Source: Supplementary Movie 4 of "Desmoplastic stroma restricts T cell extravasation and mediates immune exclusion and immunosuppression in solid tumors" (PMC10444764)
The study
The authors give mice bearing pancreatic tumours CAR T cells directed against FAP, a protein on a subset of cancer-associated fibroblasts, or against the tumour antigen mesothelin, and compare how the T cells behave in the tumour.

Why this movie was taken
It is part of a set comparing T cells in different tumour regions and on different days after injection. This one shows FAP-CAR T cells at the tumour border, day 4. The sample is a fresh 500 µm slice of a subcutaneous 4662 mouse tumour, imaged live by two-photon microscopy at 37 °C. Colours as in the matching figure: green, EGFP T cells; cyan, mCerulean tumour cells; magenta, stromal cells labelled with anti-CD90.2; gray, second harmonic signal from fibrillar collagen. Single panel, maximum projection of a 70–90 µm stack (5 µm steps). Scale bar 100 µm. No clock is printed; the methods give 2 h recordings alternating between six fields every 30 s, but this movie's frame interval is not stated.

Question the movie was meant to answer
Where are the T cells relative to stromal and tumour cells at the border, and do they move, and how?

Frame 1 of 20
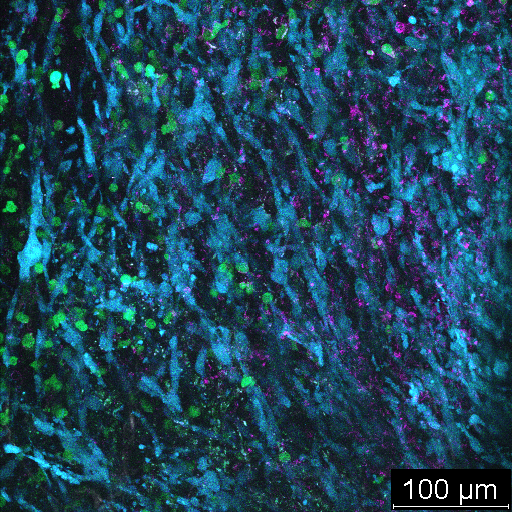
FAP-CAR T cells are sharing the edge of a pancreatic tumour with its cancer cells and stroma. Their receptor recognises FAP on a subset of fibroblasts rather than the cancer cells themselves, so their direct targets should lie among the CD90-labelled stromal cells, although CD90.2 marks more than FAP⁺ fibroblasts and can also label host T cells. In tumours generally, fibroblasts and the matrix they lay down can hold T cells at the margin. T cells crawl by actin-driven extension of a leading edge, and typically slow down and round up when they bind antigen. The movie asks where they sit on day 4 and whether they move.

The EGFP T cells have already entered the tissue but are unevenly spread. Most lie, singly or in small clusters, on one side, among loosely spaced, spindle-shaped mCerulean tumour cells; only scattered ones reach the denser tumour beyond. CD90 signal is patchy and strongest in that denser region, where T cells are few. This inverse pattern would fit local stromal killing, but uneven stroma or antibody penetration could also produce it. Little fibrillar collagen gives second harmonic signal. Many T cells are round, about 10 µm across, and a few are elongated or lobed, suggesting a mix of resting and crawling cells that only later frames can test.

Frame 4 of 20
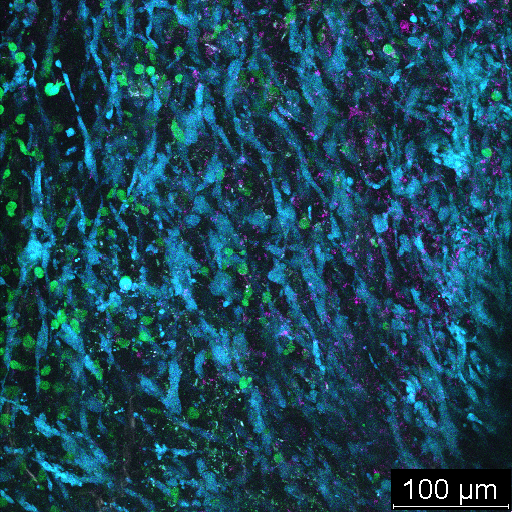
The FAP-CAR T cells are alive and actively remodelling their shape, but most probe locally rather than travel. Near the outer edge of the T cell-rich side, one very bright cell, probably a T cell, goes from lobed to contacting the tip of a thin tumour-cell process, then draws slightly away and puts out finger-like protrusions. Nearer that same edge, another stretches into a bent, worm-like form, and about 100 µm deeper a lobed T cell beside a broad tumour cell becomes elongated and shifts by about one cell diameter, both consistent with actin-driven crawling through gaps. Many round T cells hardly move, perhaps because they are resting, confined or engaged with targets; these frames cannot tell which.

The tumour cells largely keep their aligned scaffold. One appears to gain a long, beaded process, through extension or a small depth shift. T cells remain sparse in the CD90-rich region, with no clear advance into it, although CD90 signal has already dropped by about 40%. It drops even where there are almost no T cells, which suggests bleaching of the antibody label rather than stromal loss. Brief tumour-cell contact need not mean antigen recognition, since this CAR targets FAP, and no killing is evident.

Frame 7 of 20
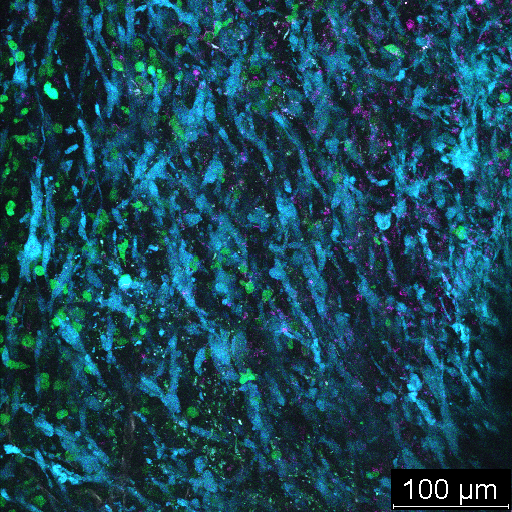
Some FAP-CAR T cells now crawl while others stay put and reshape, so motility differs from cell to cell within the same tissue. A loose cluster of T cells between neighbouring tumour-cell processes thins out, as its members move apart or leave the imaged depth. Beside a round, mCerulean-bright tumour cell, EGFP signal first shows at the rim, then as a small body just above, then as a T cell about 15 µm away, stretched with a tapered rear pointing back. If this is one cell, it crawled nearly two cell diameters between consecutive frames. The round cell itself carries EGFP signal as strong as any T cell's, so a second T cell probably lies on or over it; the projection cannot show whether they touch. The very bright cell near the outer edge withdraws its protrusions and becomes a compact oval, and the worm-like cell also shortens, so elongation is transient.

In the CD90-rich region, one T cell comes into view, lengthens, then shortens and dims, and another round one becomes spindle-shaped. T cells there are therefore few but not immobilised, though there is no collective advance. The long, beaded tumour-cell process is lost while fine neighbouring ones appear, which makes a depth shift likelier than growth, though retraction is possible.

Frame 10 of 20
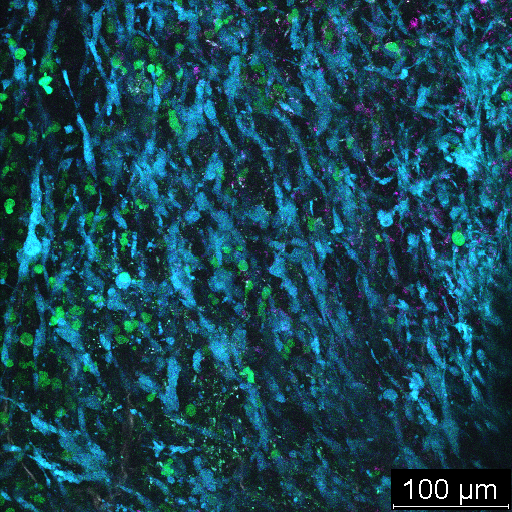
The FAP-CAR T cells keep alternating between stretched and rounded shapes, so being round here need not mean being permanently arrested. The T cell that had crawled away from the round tumour cell now loses its tapered rear, becomes two-lobed and nearly stops, so its run was short. The very bright cell buds into several lobes, then a bilobed form. Beside a broad tumour-cell process, another T cell changes from star-shaped to bent without leaving. In the CD90-rich region, one spreads to one side, then rounds up almost in place. This is probably cortical contraction and actin protrusion without enough traction or space to travel, though target engagement could look similar.

The round tumour cell now separates visibly into two parts, an EGFP-bright core about 9 µm across, probably a T cell, and a paler mCerulean body showing around its far side. The core also puts out a thin EGFP process, as a T cell would. Toward the lower tumour edge, a dim T cell brightens over several frames into a lobed body, probably arriving from another depth. T cells make no net advance into denser tumour. CD90 signal is down by about 70% since the start, fading smoothly on both the T cell-rich and T cell-poor sides. It also fades, more slowly, in a companion recording with control T cells, so bleaching is likelier than stromal killing.

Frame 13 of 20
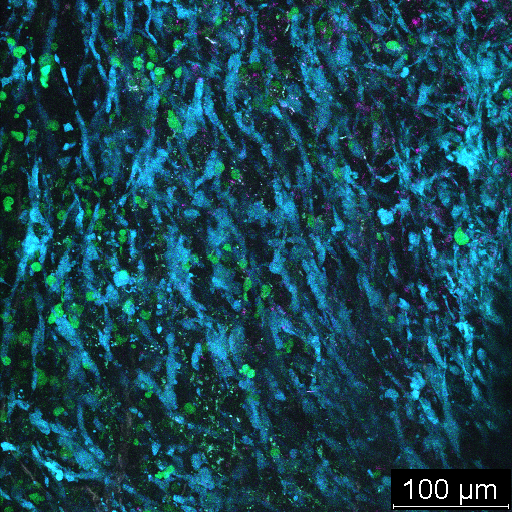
The FAP-CAR T cells still reshape more than they travel, and repeated cycles of shape change in the same place now look typical. In the CD90-rich region, the large T cell that had rounded up spreads to one side again without leaving. The very bright T cell near the outer edge pulls its lobes into an elongated body, shifting by about a cell diameter or less. The T cell that made the short run above the round tumour cell becomes hook-shaped, arching toward a neighbouring tumour-cell process, then appears as two small bodies with a thin tail, probably squeezing through a narrow gap, although two overlapping cells could look the same.

The round tumour cell's mCerulean body, now about 13 µm across, extends well beyond the EGFP-bright core, which stays about 8 µm. The core is therefore probably a T cell sitting on or over it, while the tumour cell swells, spreads into view or slides out from under it. Its fluorescence stays bright, so this is not evidence of killing. Below it, a T-cell cluster thins, and a small mCerulean body comes to overlap one T cell; in a projection this proves neither contact nor killing. Several tumour-cell outlines change together, favouring tissue shifting in depth over coordinated remodelling. T cells make no net advance into the denser tumour.

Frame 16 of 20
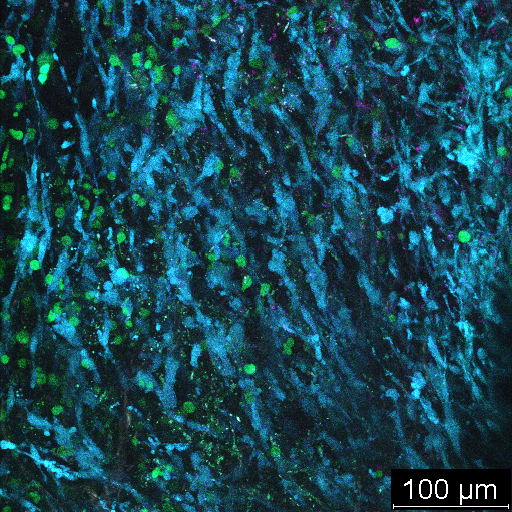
The FAP-CAR T cells continue to change shape without going far, and several now contract into compact bodies. In the CD90-rich region, the large T cell loses its sideways bulge and becomes round almost in place, completing another spread-and-round cycle. A multi-lobed T cell deeper among the tumour cells also gathers into a single smooth sphere, probably by cortical contraction. T cells as a group are now quieter than early on: tracked ones typically shift only about 0.4 µm between frames once tissue drift is removed, against about 1 µm at the start.

Just above the round tumour cell, the two-lobed T cell lengthens, then concentrates its body at one end and leaves a thin tail pointing toward that tumour cell. This resembles a migrating cell's uropod, the tail-like rear, yet the body barely advances, so the tail may be held by an adhesion or a tight gap. The EGFP-bright core on the round tumour cell also sends out a thin process on the side away from the tumour body, which strengthens the case that it is a T cell staying in place there. A larger, tapered T cell beside a broad tumour-cell process shortens and dims, through contraction or a move in depth.

Most tumour cells stay bright and aligned. The T cells still make no net advance into the denser tumour, and no killing is evident.

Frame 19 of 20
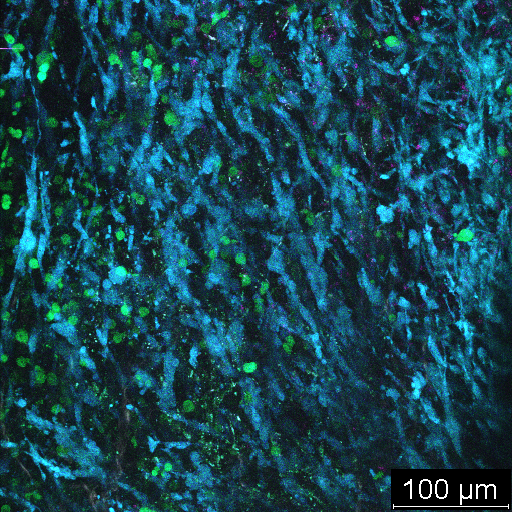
The FAP-CAR T cells still cycle between protrusion and contraction almost in place. The T cell just above the round tumour cell draws its thin tail back over successive frames and ends as a compact sphere, with its body hardly displaced. Any attachment holding the tail was therefore temporary, and its release, probably through actomyosin contraction, did not lead to a run. In the CD90-rich region, the large T cell does the opposite, pushing out a sideways protrusion again, so its rounding was reversible.

The T cell on the round tumour cell holds its position and keeps its thin process extended, while the tumour body beneath remains fluorescent and broad, about 14 µm. A stable contact is possible, but the projection cannot prove it, and this CAR does not target tumour cells. Below it, an elongated T cell condenses into a brighter, rounder body as the small tumour cell overlapping it fades from view. Loss of that tumour cell would be notable, but a neighbouring tumour body dims too, so a depth shift is likelier.

Toward the lower tumour edge, a clumped T-cell mass resolves into separate small round bodies, by cells moving apart or by one cell fragmenting or dividing. Faint wavy collagen becomes more visible nearby, so a depth shift may contribute. T cells make no net advance into denser tumour.

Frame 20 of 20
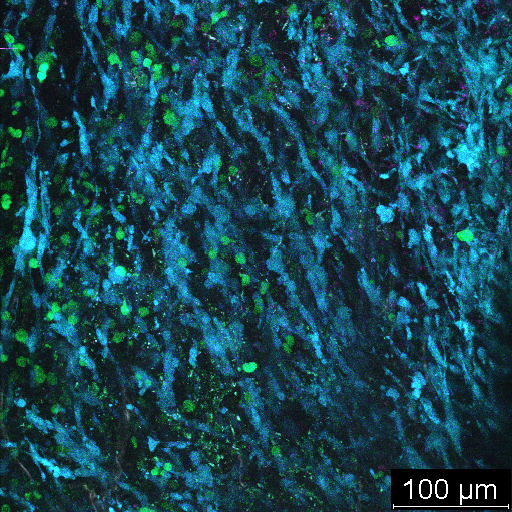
The FAP-CAR T cells end the movie as they spent it, extending and retracting without sustained migration. Below the round tumour cell, the T cell that had just condensed now sends a narrow, tapered process toward it, about one cell diameter long, while its body stays put. This is probably actin-driven probing, though a trailing tail would look similar. In the CD90-rich region, the large T cell pulls in its sideways protrusion and becomes more compact again, so it keeps its cytoskeleton active without gaining ground.

The round tumour cell keeps its mCerulean, with the probable T cell still over one side of it and that cell's thin process still extended. The pairing has lasted throughout, but nothing here reports killing. Most T cells remain among the loosely spaced tumour cells, with few in the denser region where CD90 label was strongest. At this border, T cells are motile in shape but mostly confined in position. In human tumour slices, too, most T cells in stroma hardly move, and tight gaps make some shuttle back and forth (PMC4600956); this movie cannot tell whether stroma, tight spacing, antigen engagement or declining health of the slice holds them.

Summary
FAP-CAR T cells carry a receptor aimed at a subset of fibroblasts, and they crawl by pushing out an actin-rich front and contracting the rear. The frame interval is not stated, so times here are frame numbers. From frame 1, most T cells lie among loosely spaced, spindle-shaped tumour cells on one side, with few in the denser, CD90-richer tissue. By frame 7, a T cell above the round, mCerulean-bright tumour cell has stretched after a run of about 15 µm. It is two-lobed by frame 10, trails a thin tail at frame 16 and is a compact sphere by frame 19. Another EGFP-bright body, probably a T cell, overlaps the round tumour cell throughout and extends a thin process late on. A large T cell in the CD90 region, in view from frame 5, spreads (13), rounds (16), spreads again (19) and compacts (20), moving little beyond the drift of its surroundings. Tissue shifts by about 5 to 12 µm overall, most on the dense side. The tumour scaffold persists and no killing is demonstrated, while CD90 signal fades.

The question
Partly. Most T cells sit singly or in small clusters between tumour cells on the looser side, and fewer than ten lie in the densest, CD90-rich tissue (frames 1, 7, 20). They move mainly by changing shape, with occasional runs of one or two cell diameters. After correction for tissue drift, the median tracked T cell ends within about 4 µm of where it began, nine in ten end within 10 µm, and none makes a clear net advance into the denser tumour. Motion declines, from about 1 µm per frame before frame 10 to about 0.4 µm after; tissue drift slows too, so settling or ageing of the slice may contribute. Contact with stroma is unclear, because the projection merges depth, CD90 fades and CD90.2 is not specific for FAP⁺ cells. Speeds per minute cannot be calculated, and the cause of confinement remains open.

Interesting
First, CD90 signal falls by about 80% between frames 1 and 13 while mCerulean stays bright. Stromal loss would be exciting, but it fades smoothly even where T cells are few. Companion recordings fade too, including, more slowly, one with control T cells, so bleaching is likelier. Confidence is high in the fading, moderate in its cause. A genetic fibroblast reporter plus a death dye, with control T cells, would test this.

Second, the round tumour cell's mCerulean outline widens from about 10 µm (frame 2) to about 14 µm (frame 20) while the EGFP-bright body over it stays 8 to 10 µm. This could be swelling of a damaged cell, spreading, a depth shift or a tumour cell sliding out from beneath a T cell. Confidence is high in the widening, low in its cause; most T cell–tumour contacts in another tumour were brief and non-lethal (PMC8410835). Single z-planes with calcium and death reporters would decide.

Third, fine particles persist in a patch near the lower tumour edge, where intact T cells are few (frames 1–20). They are nearly as bright in the mCerulean channel as in the EGFP channel, unlike T cells. Autofluorescent or mixed debris, perhaps in phagocytes, is therefore likelier than pure T-cell fragments. Confidence in the patch is high, in its origin low. Spectral imaging, macrophage and death markers, and slices without EGFP T cells would separate these.

